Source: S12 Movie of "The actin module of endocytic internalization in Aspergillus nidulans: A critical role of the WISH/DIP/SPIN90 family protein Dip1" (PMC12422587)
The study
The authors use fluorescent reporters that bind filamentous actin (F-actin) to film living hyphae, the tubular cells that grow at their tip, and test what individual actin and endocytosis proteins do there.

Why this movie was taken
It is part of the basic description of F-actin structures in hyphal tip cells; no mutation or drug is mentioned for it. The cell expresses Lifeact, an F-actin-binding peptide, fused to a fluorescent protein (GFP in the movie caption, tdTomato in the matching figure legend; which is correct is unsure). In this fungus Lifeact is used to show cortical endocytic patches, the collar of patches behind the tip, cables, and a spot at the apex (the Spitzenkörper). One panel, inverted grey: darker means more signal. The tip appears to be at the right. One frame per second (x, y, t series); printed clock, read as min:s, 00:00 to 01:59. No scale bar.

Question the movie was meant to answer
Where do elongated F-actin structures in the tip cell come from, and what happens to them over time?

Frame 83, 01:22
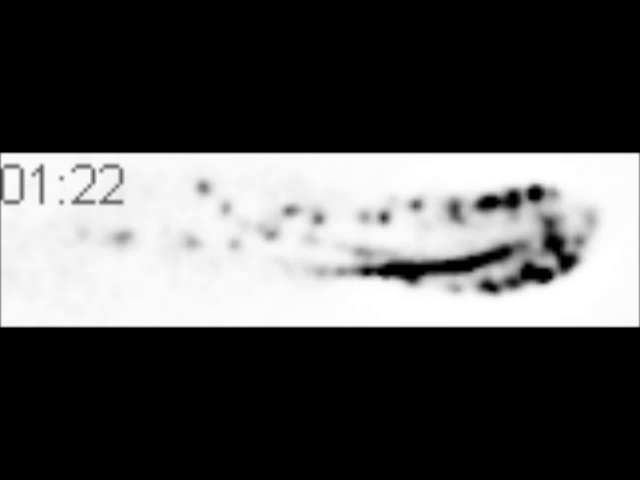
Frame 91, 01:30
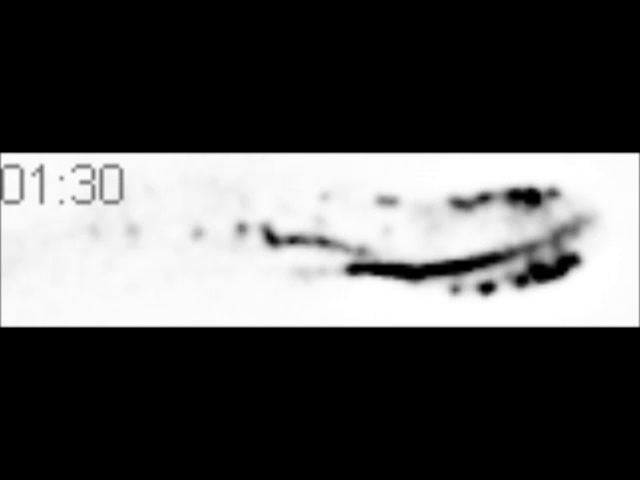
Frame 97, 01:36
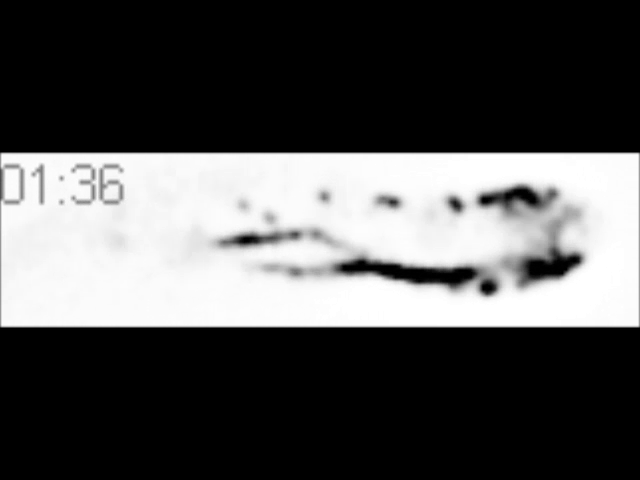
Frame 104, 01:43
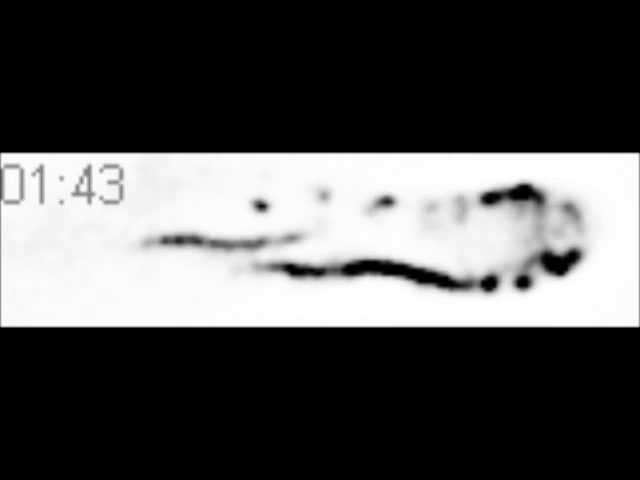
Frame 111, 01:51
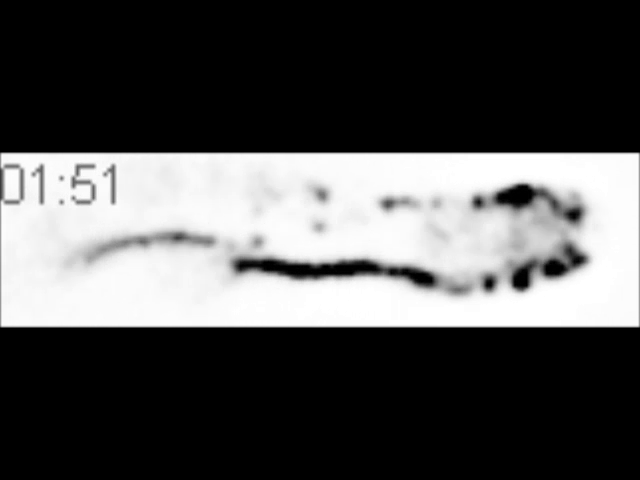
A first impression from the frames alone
The patch-free apical dome closes as patch-like F-actin moves into the apex. Seen: early on, a dome almost free of dense F-actin separates the collar from the apex. From about 01:22 dense signal on the cable side reaches nearly to the apex and stays there. The on-axis apical spot becomes weak or absent after about 01:30. By 01:51-01:59 dense round bodies sit on both shoulders of the dome. By eye, the apical limit of the signal moves forward by about a fifth of a hypha width in the first minute, with little clear net advance afterwards. Established: in growing hyphae the endocytic collar sits behind the apex. Inference: the tip may have slowed or paused, so endocytosis was no longer kept off the apex, and both cables left the tip in the same period. The notes describe each piece but do not link them as one change in tip state.

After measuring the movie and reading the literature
Actin patches fill a stalling fungal tip
In two of six movies of this fungus, actin patches that normally sit behind the growing tip spread over its front as the tip appears to slow down, although growth itself was not measured independently.

Tip growth was never measured independently of Lifeact, and two measurements do not fit a simple stall, so only the redistribution of actin is firm.

A growing Aspergillus hypha keeps its endocytic patches in a collar behind the apex, leaving a pale dome with an actin spot (Spitzenkörper) at its point. In this cell that arrangement breaks down. In a fixed zone at the front, dense pixels average 6-14 per frame in the first minute, 262 in frames 81-100 and about 1170 at the end. On the side with the long cable the dense front moves up from about 01:18; on the other side it jumps from x~545 to 584 only after about 01:48, with round bodies on both shoulders. On-axis apical signal falls from 91 to 17 grey levels by frame 91. Width is steady and sharpness nearly so, which makes a large focal shift unlikely.

Did the tip stall? The outer limit of signal advances at 0.47 px/s in frames 31-60, 0.18 in frames 61-86, then not at all. That fits a pause. Against it: the limit was also slow in the first 30 s with the dome open, the cable side began filling while the limit still advanced, the lower shoulder kept moving, and on the axis the limit is set by the very spot that fades.

Including this one, 2 of 6 movies show an open dome becoming capped. S10 does so more completely: the edge decelerates, the gap to dense patches shrinks from 13 to 2-3 px and the tip ends as a solid cap. S9 is capped and hardly moves but shows no transition. S5 slows to 0.17 px/s yet stays open, its gap shrinking only from 35 to 28 px. S11 has worms in an open, advancing tip, so worm release alone does not close the dome. S1 was too coarse.

The source paper shows the closing frames in Fig 5 but discusses only cables and worms. The principle is published: in Neurospora, patches form a cap in slow tips without a visible Spitzenkörper and a collar in fast ones, and collar-apex distance is reported, in a cited study that I did not open, to follow growth rate in A. nidulans. A review states that the collar dissipates when growth stops. What is left as new is the rapid reversal from collar to cap in two tips; its cause is untested. It is useful mainly as a caution that the worm movies S9, S10 and S12 may show tips that are not growing normally.

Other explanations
1. Focus or section drift. About 0.15. For: single-plane movie, sharpness slightly lowest at the end (37 to 32). Against: width is constant, flanks stay distinct and the centre stays clear; S10, captioned 4D, shows the same.
2. The tip is reshaping, turning or becoming blunter while still extending. About 0.2. For: the late outline is blunt, with shoulders advancing. Against: no new apical spot is visible and both shoulders fill with patches. It may coexist with the main explanation.
3. Light or imaging stress as trigger of a pause (not exclusive). Cannot be tested. S5, filmed five times faster for 2 min, slows but does not cap.
4. Display saturation or scaling. Below 0.05: background and gradients are stable. Saturation does prevent true intensity measurement.
5. Cable or worm remnants rather than patches. About 0.1: the cable's front end leaves around frames 94-100, while the front mass remains and later resolves into round bodies.
6. Worm release causes closure. Below 0.1: S11 has worms with an open, advancing tip.

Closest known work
Nearest opened: PMC12387980, Neurospora crassa. Patches form an apical cap in slow tips without a visible Spitzenkörper and become a subapical collar as growth speeds up (0.26 vs 1.75 µm/min in germlings). It cites Vasselli et al. 2023 (not opened) for a strong correlation of collar-apex distance with growth rate in A. nidulans, C. graminicola and N. crassa. Same: patch position goes with growth and Spitzenkörper. Differs: that is cap to collar in development; here the reverse, within about 40 s in S12 and about 2 min in S10.
PMC7889276 (opened): review stating that the collar is kept during growth and dissipates when growth stops. Same principle; the passages returned do not describe forward filling of the dome.
PMC4860496 (opened): A. nidulans actin cables; mentions coordinated growth cycles; the passages returned show no collar-to-cap change.
PMC3365027, PMC12704382, PMC9882835: seen only in search lists, not opened.
Left as new: the live time course of the reversal in 2 tips.

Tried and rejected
Dense signal within 30 px of a smoothed edge was noisy in S12 because edge and apical spot share the same signal; a fixed window and per-shoulder fronts were used instead. First kymographs of S9, S10 and S11 were invalid because black bars were included; repeated after cropping for S9 and S10. The first S5 gap picked up the apical spot; replaced by the collar front. A rotated S11 kymograph missed the tip, so S11 is judged by eye only. The clock's grey could not test display scaling because the crop missed it. S1 is too coarse. The other 23 movies, including the mutants, were not opened.

